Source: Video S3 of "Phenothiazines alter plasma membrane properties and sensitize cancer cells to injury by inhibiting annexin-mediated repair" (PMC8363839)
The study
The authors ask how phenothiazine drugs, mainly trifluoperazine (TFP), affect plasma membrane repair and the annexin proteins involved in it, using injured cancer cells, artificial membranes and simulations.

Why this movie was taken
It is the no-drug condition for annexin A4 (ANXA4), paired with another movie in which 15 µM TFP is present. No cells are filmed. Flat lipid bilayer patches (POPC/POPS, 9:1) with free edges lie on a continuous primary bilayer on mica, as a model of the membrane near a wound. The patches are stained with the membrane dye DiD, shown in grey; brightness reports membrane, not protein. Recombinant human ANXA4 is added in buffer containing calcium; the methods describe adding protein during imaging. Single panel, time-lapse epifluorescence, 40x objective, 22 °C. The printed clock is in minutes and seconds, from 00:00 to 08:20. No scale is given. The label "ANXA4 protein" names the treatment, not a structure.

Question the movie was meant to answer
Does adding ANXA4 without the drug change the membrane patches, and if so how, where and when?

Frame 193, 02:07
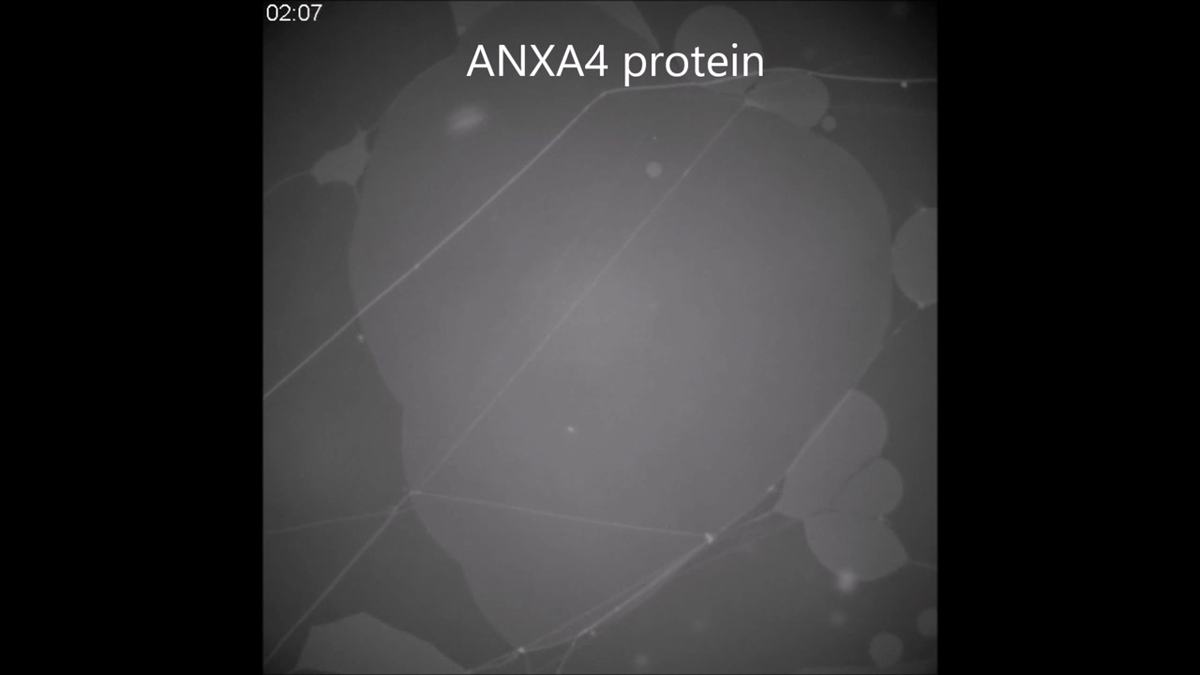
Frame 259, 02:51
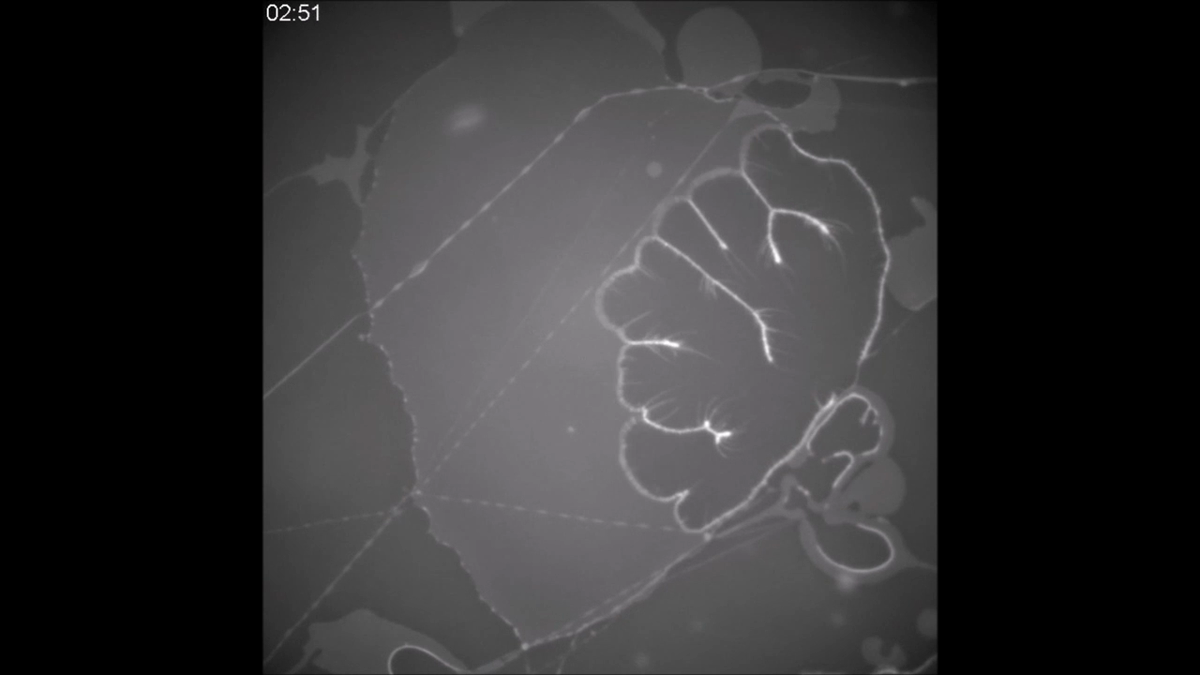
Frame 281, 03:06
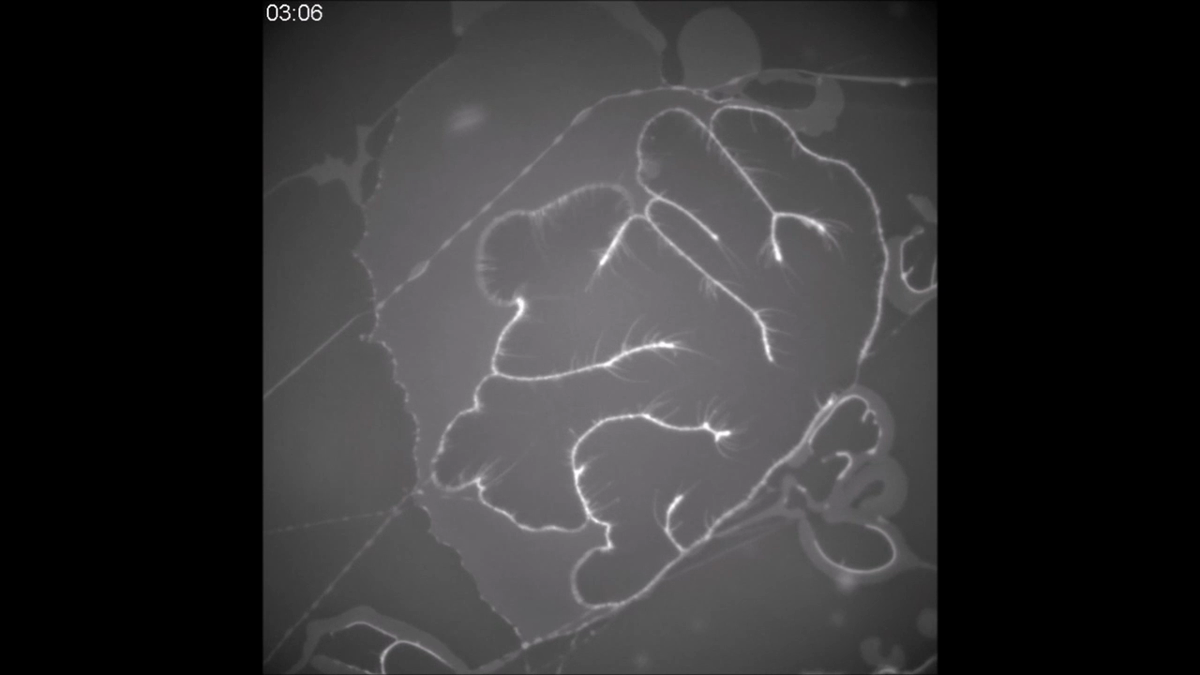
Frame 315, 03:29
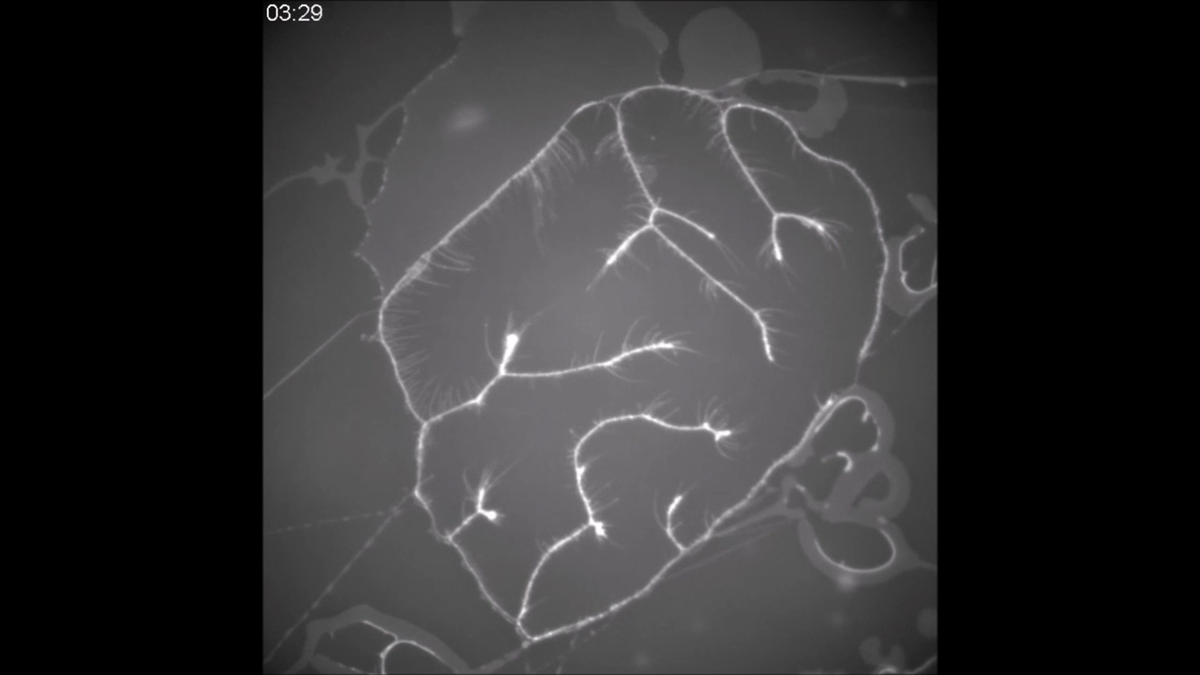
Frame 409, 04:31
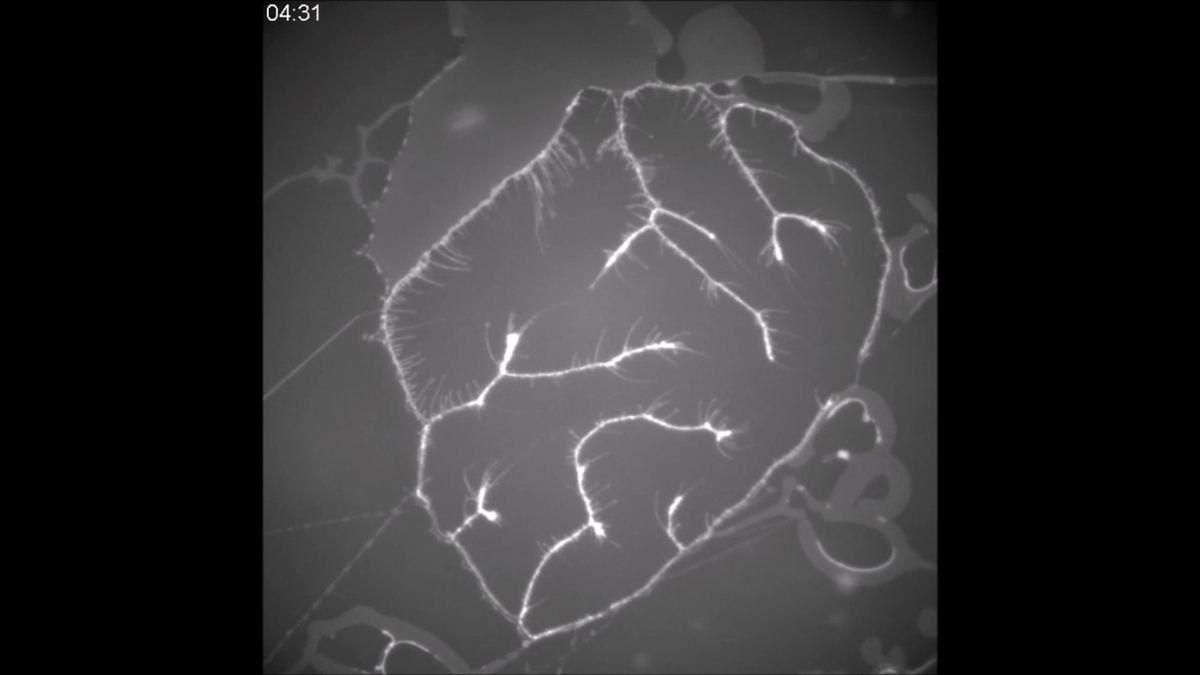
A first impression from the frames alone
A thin pre-existing tube seems to have stalled the front and left its position as two roll stubs. Seen: the advancing lobes line up roughly parallel to the thin beaded tube (frames 258-259). One stretch then stalls and is breached by a lobe (about 279-281). In the final network the upper stub lies almost on the tube's former line with the same slope, and the opposite bulbous stub lies near that line. The notes treated stall and breach as roll tightening, and the tube as simply gathered up. Inference: tubes may be graded barriers, the thin one holding for seconds and the thick one permanently, so the branched pattern partly inherits older lipid strands. The faint thread later joining the stubs could be part of the tube rather than unbroken roll. Coincidence is possible because lobes break at only a few places.

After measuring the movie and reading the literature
Thin lipid strands snag a rolling membrane edge
In one membrane patch that rolls up under annexin A4, the rolling edge slowed for several seconds at each of three thin lipid strands already lying across the patch, and two short stubs of the final branched pattern were left where two of those strands had been.

Annexin A4 makes the free edge of a membrane patch roll inward. Before this, the patch is crossed by straight lipid strands: the thick one (TK), the thin one the first reader named (T1), a fainter one (T2) and a lower one (T3). All that follows comes from one patch; no other movie here shows rolling, and no patch without strands, no height data and no cut strand exist to test cause.

What is seen. The front slowed at 3 of 3 thin strands, in 24 of 29 sections; the upper half of T2 did not slow it. Speed fell from 22-36 px/s to 5-6 px/s. In 9 of 9 usable steps, fronts far from strands moved further at the same moment. Moving the three strands together as a rigid set rarely matches so slow a zone (p=0.008). Against this, a strictly centred test gave T1 only p=0.058, because the delay builds up a few pixels beyond contact.

The upper stub lies on T1 (0.1 px, 45 against 49.9 degrees). The bulbous stub lies by T2, 22 px from T1, so the reader's second match was to the wrong strand, and the thread between the stubs follows neither. Strand length lies on final rolls twice as often as expected (21% against 10%, p=0.024), yet only 24% of roll length is near strands against 16% of area: strands place a small part of the pattern.

Where the front crosses, the strand's contrast disappears, while its continuation outside the patch is unchanged. It is taken up with the roll and is not a mark on the mica.

What is inferred. T1 rolls bowed 9-13 px (about 3-4 um) and returned to within 1.5 px of the line at three of five points. All three T2 points moved back, but past the line; neither trackable T3 point returned. Rolls away from strands moved at most 2.5 px over the same frames at 27 points, though those rolls are older. A taut tether would do this, but so might extra lipid or adhesion with the rolled membrane pulling back. "Graded barriers" is not supported: the faintest strand held about as long as the others, and only one thick strand exists.

In print. The source paper shows this field in Fig. 3C without comment; text and supplement are silent. The nearest paper opened, PMC6037701, reports ANXA4 rolling and tubes as bleb sites for other annexins. What is left as new is a strand delaying the roll and leaving a stub.

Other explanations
1. Coincidence: about 4%. Against: rigid-set test p=0.008, 9 of 9 same-time comparisons. For: T1 alone p=0.058 in the strictly centred test; T2's upper half has no effect.
2. General slowing as rolls thicken or lobes merge: about 6%. Against: far fronts moved 2.6 times as far in the same frames. For: all fronts slow after about frame 291, which was not used.
3. Passive obstacle (extra lipid, local stacking or stronger adhesion) without tension: about 40%. Explains the delay and T3's lack of return; the return at T1 would then need pull from the rolled membrane or its fringe of filaments.
4. A mica step or fold of the lower membrane: about 5%. Against: beading, and loss of the line inside the patch after the front passes while it persists outside.
5. Image artefact: under 2%. A repeated frame every 30 file frames adds about 1.3 s timing error; focus is lost only after about 07:07.

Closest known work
Nearest: PMC6037701 (opened; text, not its figures or movies): ANXA4/A5 roll patches from edge points in the same assay, tubes and defects are where ANXA1/A2 blebs begin, and a roll-radius stop criterion is modelled. Left as new: a strand delaying the ANXA4 front and placing a stub.
PMC5102442 (opened): point pins between stacked bilayers nucleate ruptures and leave threads. Same kind of idea; differs in being point pins, ruptures, no annexin, no front delay at a line.
PMC5696365 (opened at keywords): ANXA4 rolling, colliding rolls; no strand effect in passages read.
PMC9800579 (opened at keywords): folding at defects; no strand effect in passages read.
PMC12735085 (not opened; listing only): peptide at patch edges; different.

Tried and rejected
Centred +-6 px line score: T1 p=0.058, reported above; offset search then applied equally to random lines. Thread between stubs as the old strand: rejected. Second stub belonging to T1: rejected, it lies by T2. Strength graded by brightness: not supported among T1-T3. Strands as the main source of the branched pattern: rejected, 24% of roll length near strands v 16% of area. Repeat in S1, S2, S4: no rolling there. First stub-angle script failed, rerun in a check.

